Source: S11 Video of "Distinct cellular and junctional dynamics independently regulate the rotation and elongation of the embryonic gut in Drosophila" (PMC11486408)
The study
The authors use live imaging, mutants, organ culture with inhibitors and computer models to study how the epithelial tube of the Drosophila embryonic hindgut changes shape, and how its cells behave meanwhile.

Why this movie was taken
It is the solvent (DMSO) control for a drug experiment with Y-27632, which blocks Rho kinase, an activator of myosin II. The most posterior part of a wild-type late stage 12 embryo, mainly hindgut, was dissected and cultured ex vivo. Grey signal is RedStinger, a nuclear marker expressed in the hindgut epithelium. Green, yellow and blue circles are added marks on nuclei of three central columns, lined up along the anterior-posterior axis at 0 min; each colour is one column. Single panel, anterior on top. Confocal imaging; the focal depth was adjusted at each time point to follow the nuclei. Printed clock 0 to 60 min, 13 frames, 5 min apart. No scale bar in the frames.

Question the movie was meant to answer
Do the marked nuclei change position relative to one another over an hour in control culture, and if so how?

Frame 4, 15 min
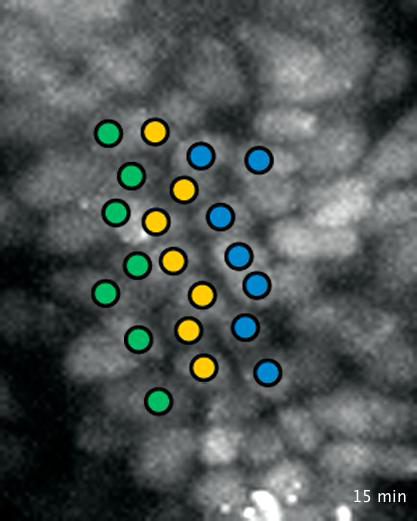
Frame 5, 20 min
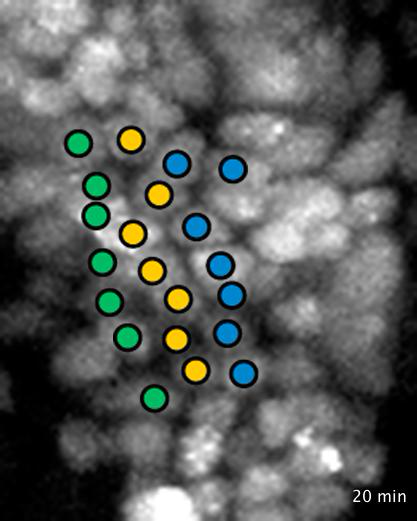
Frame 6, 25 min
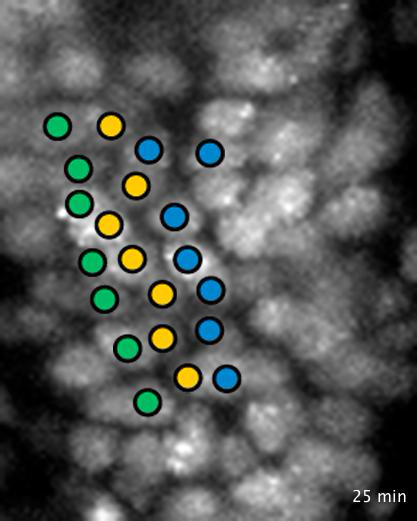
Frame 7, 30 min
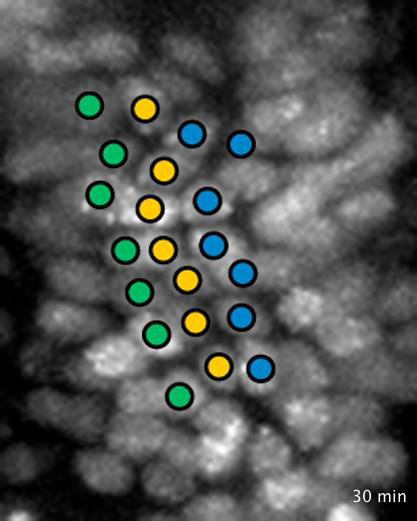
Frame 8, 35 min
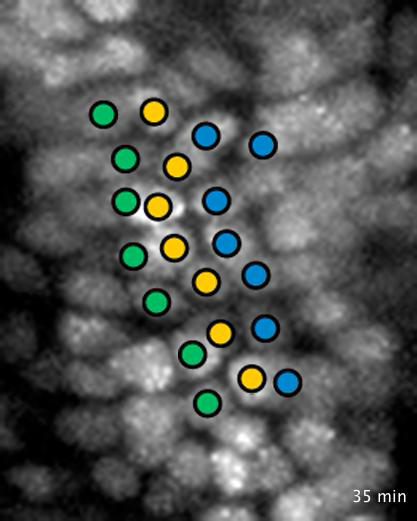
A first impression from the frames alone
The marked sheet becomes wedge-shaped: its posterior end narrows strongly while its anterior end widens. The notes report an overall narrowing of about a tenth, but that average hides opposite changes at the two ends. By my estimate from the marks, the distance between the flanks' last nuclei falls to about half its 10-15 min value by 45-50 min, and stays near 60% of its 0 min value at 60 min. The distance between the flanks' first nuclei rises by up to about 40% at 45-50 min and is still about 20% up at the end. The posterior narrowing is nearly steady, unlike the frame-to-frame sway. Inference: convergence may be local, with posterior cells packing closer around the circumference or the tube tapering there while anterior cells spread. A lengthwise gradient like this would make lean and width depend on where nuclei are marked. The main alternative is that the posterior wall rolls or tilts out of the plane and is foreshortened.

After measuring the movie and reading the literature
Only the gut's rear marked cells crowd together
In one cultured fly hindgut, three marked rows of nuclei draw together by about a quarter to a third at their rear end over an hour while the front ends up about as wide as it began, but none of four other movies clearly repeats this and a flat view of a bending tube cannot tell crowding from tilt.

The decisive test is missing: the movie is a refocused projection without depth or membranes, so surface width cannot be measured. Repetition was testable and was weak: 0 of 4 other tracking movies clearly show the effect.

The embryonic hindgut lengthens as cells intercalate and twists as they slide. The first reader proposed that this control explant's marked patch becomes a wedge, narrow behind and wide in front.

The raw distances are right. The last flanking nuclei go from 106 px to 57 px at 50 min and 64 px at 60 min; the first go from 89 to 125 and then 107 px. But the columns lean by about 20 degrees, so a distance between two named nuclei mixes width with slant. Across the columns, the first pair is only 7% wider at the end, and fitted anterior width returns to its start (104 and 102 px). A temporary front widening near 45-50 min remains. The posterior narrowing survives: 0.68 of its early value [0.61-0.92], against 1.00 in front. It keeps its sign in 21 of 21 single omissions (0.69-0.87) but weakens to 0.86 without the last pair, and it is not steady.

Local convergence is one reading. The posterior half ends about 1.2-fold longer and narrower, both gaps shrink, and the last green nucleus comes to lie behind the last yellow, next to the last blue. Par-3, poor in intercalation, does not narrow there, although its organ depth falls like wild type.

Several measurements speak against it. The Y-27632 explant narrows posteriorly by 19% with almost no intercalation reported; E-cad mutants, which intercalate, hardly narrow there. Only 1 of 7 gained contacts joins the two flanks, and changes are spread along the patch. The posterior half first shortens, and its hull area falls 28% in a single 5 min step, more like refocus, tilt or marking than tissue flow. The wall slopes in depth and the posterior part of the cultured gut sinks. I give surface convergence 40% as at least half of the narrowing and foreshortening 40% as its main cause.

Fig 5B prints these frames, but the paper discusses only slant; its model has one perimeter. Staggered convergence is known in fly renal tubules (PMC4251826). I found no hindgut report. What is left is a suggestion from one explant that needs a 3D membrane measurement.

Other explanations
1. Tilt, roll or curvature change with foreshortening (40% as main cause; untested). For: S1 Fig's Y-Z view shows the dorsal wall sloping in depth, DV depth falls to a median of about 0.75 in wild type (S3 Fig), S9's posterior part sinks out of focus; Y-27632 narrows too; sudden loss of hull area. Against: simple roll about the long axis should not lengthen the posterior half and usually shrinks one gap more; Par-3 has a similar DV depth fall (S3 Fig) without the narrowing. Relief of an AP slope could lengthen the projection, so a mixture stays open.
2. Marking or tracking error (15%). For: six assignment residuals above 22 px, including green 5 and 6 and last blue, about half a nuclear spacing; focus changed each time point. Against: circles sit on nuclei by eye in enlarged frames, both gaps shrink, leave-one-out keeps the sign.
3. Column slant in the raw pair distance. Seen: explains more than half of the first pair's final +20%; does not explain the posterior loss.
4. Wandering of few nuclei (5% as sole cause). E-cad's normalised end-to-end ratio reaches 0.71-0.75 at 55-60 min without steady trend, as low as the main movie's 0.75 at 60 min. The main movie has the lowest averaged posterior value (0.68), but its interval overlaps wild type and Y-27632.

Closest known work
PMC4251826 (opened, passages): nearest known result. In fly renal tubules convergent extension occurs earlier in the distal than the proximal half, with an EGF gradient and distal-only polarised myosin. Same: convergence staggered along an epithelial tube. Different: organ, and 4-D reconstruction of the distal region there against one projected explant here. Left as new, if real: the same in the hindgut.
PMC11486408 (opened): same movie and organ; convergent extension and sliding, ends not compared.
PMC5997448 (opened, passages): same lab's sliding paper, same nuclear tracking with adjusted depth; no regional width in the passages read.
PMC8612734 (not opened, abstract only): regionalised cell behaviours in salivary gland tube formation.
Localised JAK/STAT signalling in the hindgut is a lead from memory; that paper was not found, and PMC4251826 only mentions that hindgut elongation depends on JAK-STAT.

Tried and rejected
Lasting anterior widening: rejected; +7% for the first pair and none by line fit. A temporary widening at 45-50 min remains (+28% for the first pair, about 12% by line fit) and is confined to the front pair.
Steady narrowing: rejected.
Dependence on myosin activity: not supported; Y-27632 also narrows posteriorly.
Concentration of neighbour changes at the posterior end: not found; 7 lost and 7 gained are spread along the patch.
Ring brightness as a depth proxy: uninformative, because of refocusing and display scaling.
Literature on regional convergence in the hindgut: none found.

